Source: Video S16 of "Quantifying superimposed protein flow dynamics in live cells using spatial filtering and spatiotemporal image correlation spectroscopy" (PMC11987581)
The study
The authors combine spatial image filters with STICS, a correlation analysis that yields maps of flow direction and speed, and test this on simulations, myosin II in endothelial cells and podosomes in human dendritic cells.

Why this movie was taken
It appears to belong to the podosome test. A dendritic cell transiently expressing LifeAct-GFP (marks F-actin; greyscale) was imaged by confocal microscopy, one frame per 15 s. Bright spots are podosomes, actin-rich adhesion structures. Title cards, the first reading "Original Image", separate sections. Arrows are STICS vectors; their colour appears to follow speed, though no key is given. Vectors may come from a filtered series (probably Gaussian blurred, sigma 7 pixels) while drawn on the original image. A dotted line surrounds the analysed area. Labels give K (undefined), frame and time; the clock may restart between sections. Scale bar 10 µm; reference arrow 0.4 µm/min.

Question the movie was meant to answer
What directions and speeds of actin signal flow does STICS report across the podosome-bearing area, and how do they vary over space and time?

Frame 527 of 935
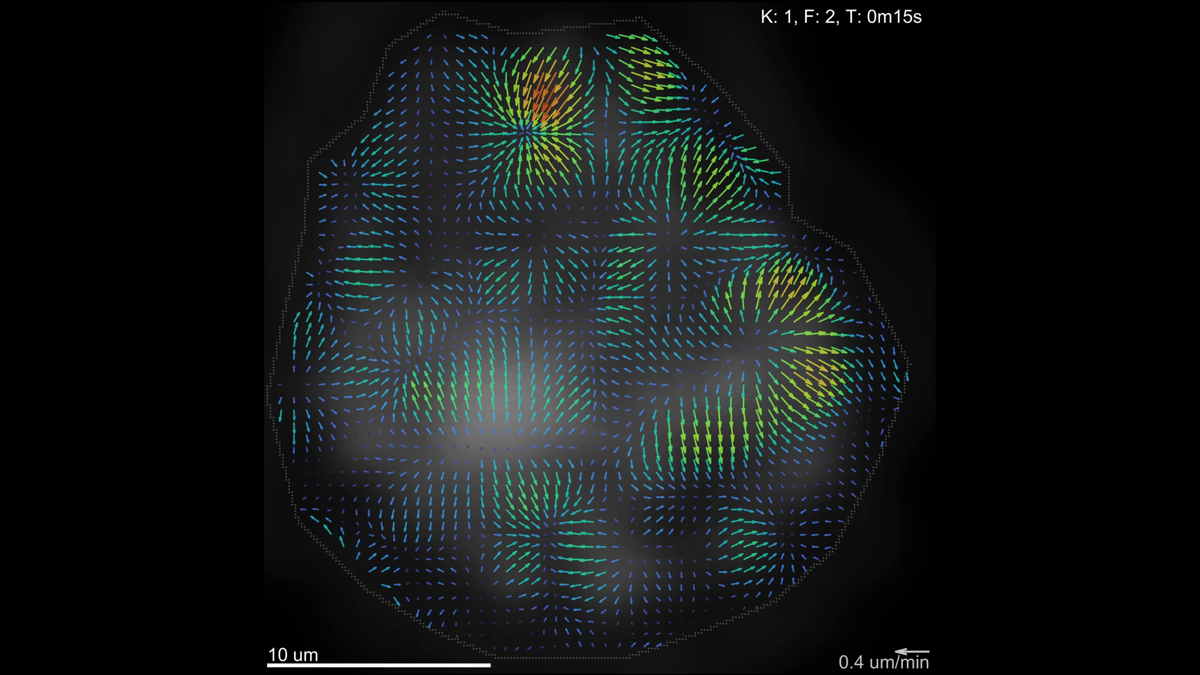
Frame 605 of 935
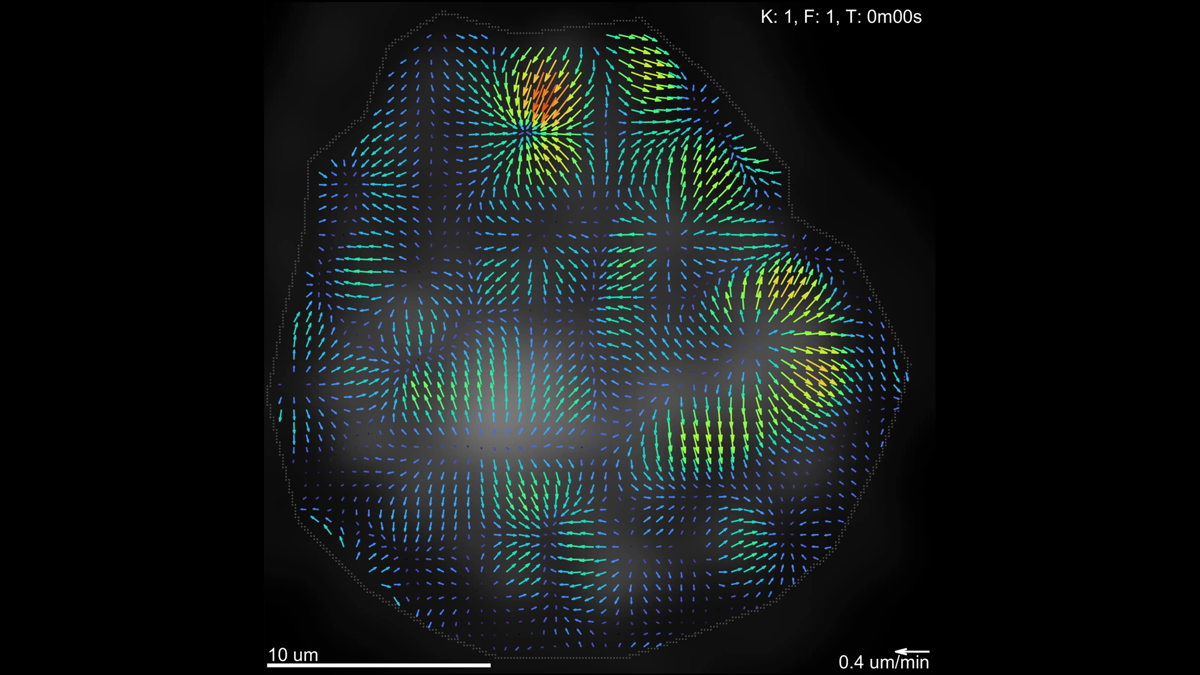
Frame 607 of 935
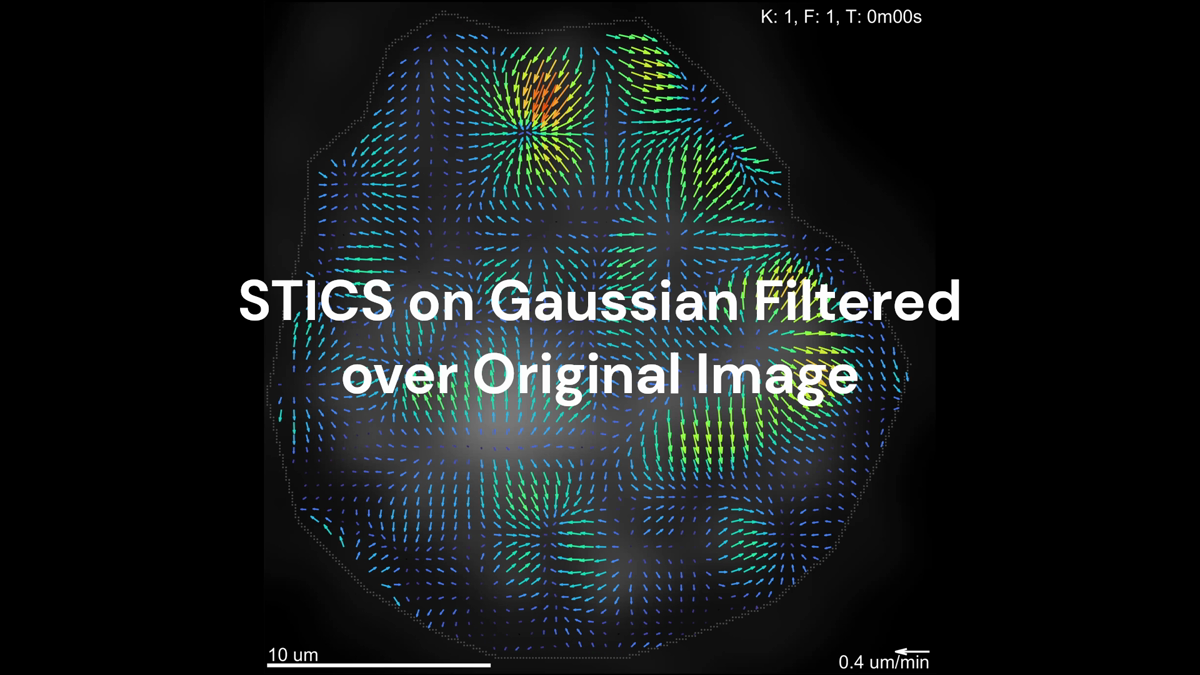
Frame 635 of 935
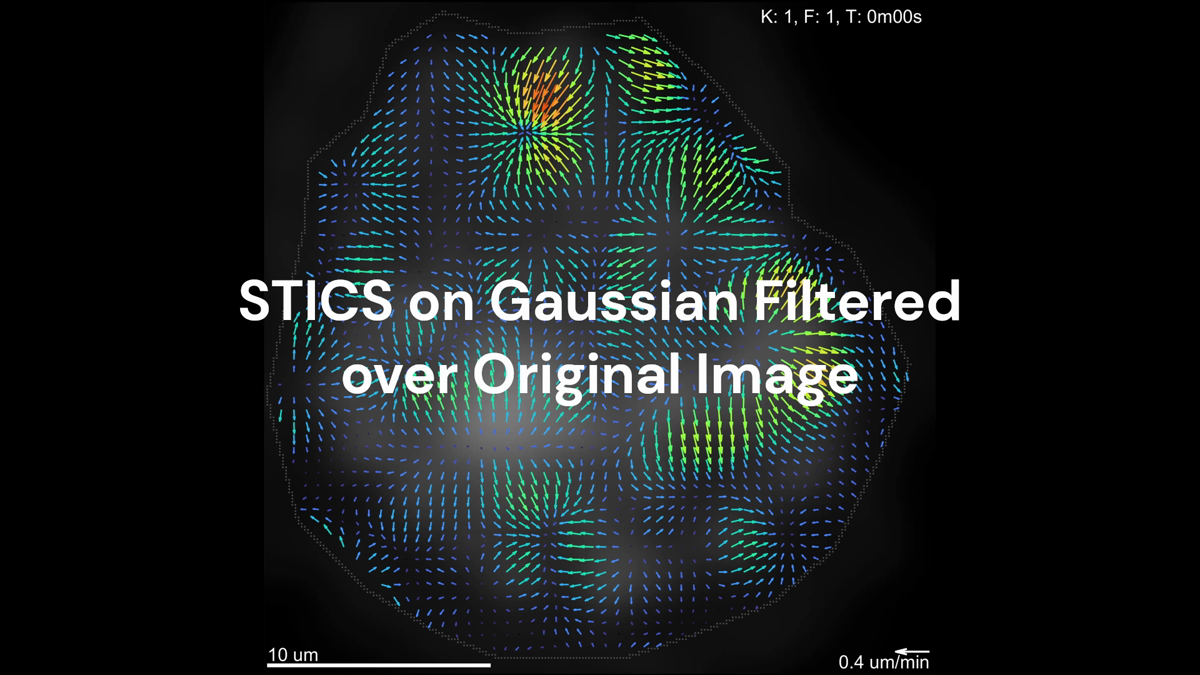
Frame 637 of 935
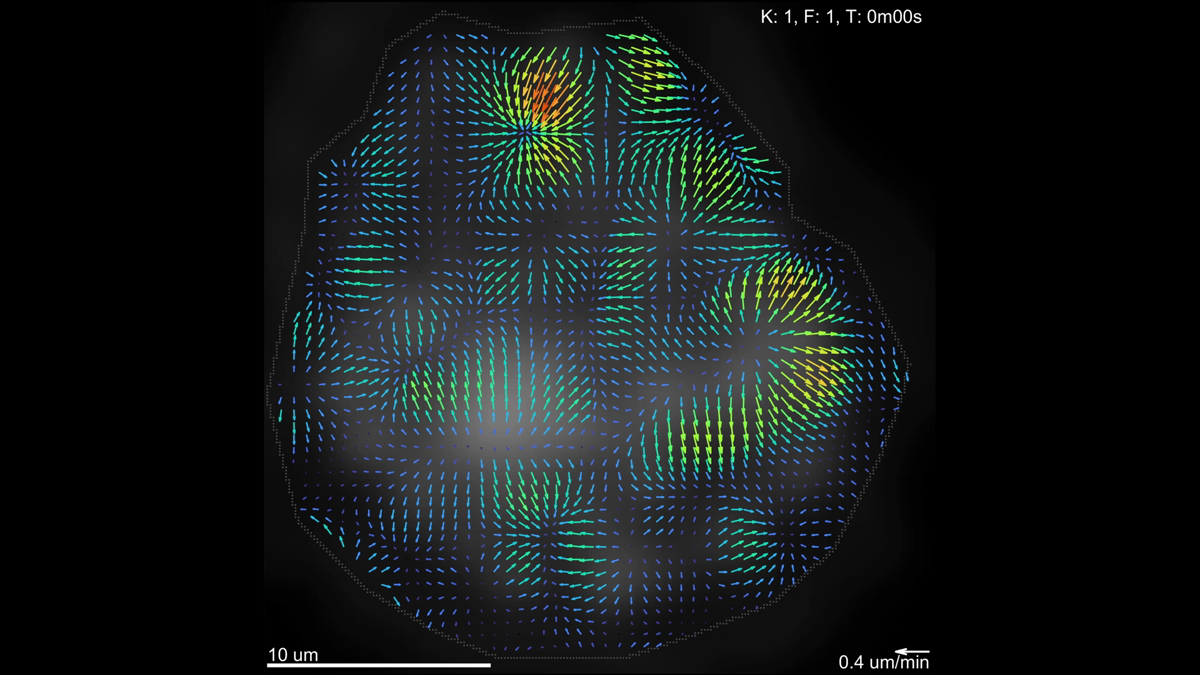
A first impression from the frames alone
The filtered flow map behaves like a field of sources and sinks of F-actin turnover. Seen: filtered vectors form stars that converge or diverge, with little obvious circulation. They diverge where cores are lost (marginal clump, slit beside the haze) and converge where the sparse-end gap fills. They are short over the dense centre of the clump and longest on its flanks. The notes found that traceable cores barely move along the arrows. Inference: the vectors may approximate the gradient of local F-actin gain or loss, perhaps amplified where the signal is dim, so the map could be read as a growth-rate map of podosome groups rather than as velocity. The same images feed the vectors and the intensity change, so their agreement alone does not prove a mechanism.

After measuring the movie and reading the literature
Actin "flow" arrows really map local growth differences
In one blurred one-minute recording of one dendritic cell, the arrows drawn as actin flow can be largely reproduced by asking where actin signal brightens faster than next door, without anything moving, so their speeds need not be how fast actin or a wave travels.

Missing tests first. The authors' STICS code is unpublished, so I could not run it on immobile flickering cores; no labelled-subunit data exist here; only one cell was available. The measured claim rests on one map of one minute; a second window was compared by eye.

Podosomes are actin-rich feet of dendritic cells that brighten and dim over minutes. The movie overlays arrows, computed by STICS on heavily blurred images, that look like actin flowing across the cluster. The first reader suspected that they mark where actin signal is gained or lost. For this map, that holds.

The arrows form stars: divergence is about three times curl. They converge on the sparse-end gap, where blurred signal doubled in a minute, and diverge from the marginal clump, which lost about 31%. The haze edge is unclear. Cores do not follow the arrows (mean cosine 0.10, n = 208).

A companion file holds the same cell at native resolution. Following the brightness centre of each 32-pixel window reproduces arrow direction (median cosine 0.98, mean 0.82) and speed (ratio 1.16) with no fitted constant. The gradient of relative growth gives 0.95. Simulated podosomes that never move but carry measured brightness traces give 0.93; podosomes moving at constant brightness give 0.50. Recomputed speeds rise with window size. A later window put the main stars where Fig. 5N shows them.

Several results cut the other way. About 9% of fast arrows disagree in sign. The immobile simulation reaches only 0.65 of drawn speed. Adding core motion improves speed but worsens direction. Speed grows more nearly linearly with window size than the simple square law predicts. The matching variant was picked after comparison; subtracting each window's mean or a static background fits worse.

The paper already says filtered maps reflect intensity fluctuations, not displacement. It does not identify a growth gradient and reports nm/min. Its own simulation returns 155 nm/min or less after blurring from about 500. A later wave study calls its STICS velocity a qualitative assessment. I found no paper stating the identity in a small search.

Untested: cause. Growth and arrows share images, so transport is unnecessary, not excluded. Shuffled flicker gives nearly as strong a field, so coordinated waves get little support here. LifeAct brightness may include height or focus. Earlier podosome studies that removed the immobile fraction are outside this result.

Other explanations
1. Podosome or actin transport along arrows. Against: tracked cores hardly follow arrows (mean cosine 0.10, n = 208); constant-brightness moving cores mean 0.24 versus 0.70 for immobile ones; a true 0.4 um/min shift of blurred images was read as about 0.02 um/min by my two variants. For: the immobile model underestimates speed and adding motion helps magnitude; unresolved actin transport between cores is not excluded; the authors' code recovers more of a moving flow (155 of 500 nm/min, Fig. 3E) than mine. About 8%.

2. Travelling F-actin waves at the mapped speed (nearest to the authors' reading). For: a wave makes one flank gain and the other lose, so direction may be right; shuffling traces among cores lowers speeds slightly (median 0.049-0.060 v 0.070; p95 0.113-0.143 v 0.148; 6 shuffles). Against: recomputed magnitude depends on window size. Waves may exist; that this map gives their speed: about 10%.

3. Brightness-constancy optical flow. Lucas-Kanade versions, 5 frames: median cosine 0.33-0.47. Rejected.

4. Uncoordinated flicker. Shuffled traces give fields of similar strength, though a different map (cosine -0.14 to 0.10). Not excluded. It is a growth gradient too, but would remove any mesoscale biology.

5. Drift, bleaching, saturation, noise. Series were registered; mean rises 46 to 51 over frames 1-5, saturation at most 0.01%. Frame 1 is visibly noisier; its effect was not tested separately. Unlikely.

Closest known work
Nearest, opened: PMC11987581 (source): same data, same idea that filtered arrows report intensity change rather than displacement. Left as new: the quantitative identity with a relative-growth gradient, and window-dependent speed, for one map.

PMC10202956 (opened, passages): model in which neighbouring podosomes grow as others depolymerise; calls STICS wave velocity a 'qualitative assessment' yet compares magnitudes between drugs. Same: arrows as height or growth waves. Differs: no growth-gradient identity in the passages read.

PMC5062568 (opened, passages): twSTICS of LifeAct, vinculin and talin in dendritic-cell podosomes, read as directional flow. Differs: unblurred, Fourier immobile filter, 16-px windows, 10 frames; my result does not carry over to it.

PMC4567080 (abstract only): optical flow with a source term, the general mathematical problem.

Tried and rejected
Periodic STICS with window-mean subtraction (median cosine 0.60-0.65); subtraction of 5-, 10-, 20- or all-frame means (-0.03 to 0.34; up to 0.73 with padding, down to -0.46); Lucas-Kanade and -growth x intensity gradient, 5 frames (0.10-0.55); intensity gradient (-0.2 to 0.1). Shifting window centres changed agreement little; a larger scan returned nothing. Growth gradient fits best at the first window (0.567) and is near zero or slightly negative by three frames later (-0.08 to -0.16), a check. Positive control for standard STICS on unfiltered images: 0.36 of 0.40 um/min recovered, over 99% within 45 degrees; but my matching variant recovered only 0.10 of 0.40 there. Divergence versus Laplacian of relative growth 0.65 drawn, 0.88 recomputed. Unfiltered arrows are less well explained by centre drift (median 0.71, mean 0.40). Three searches outside podosomes found nothing directly relevant.

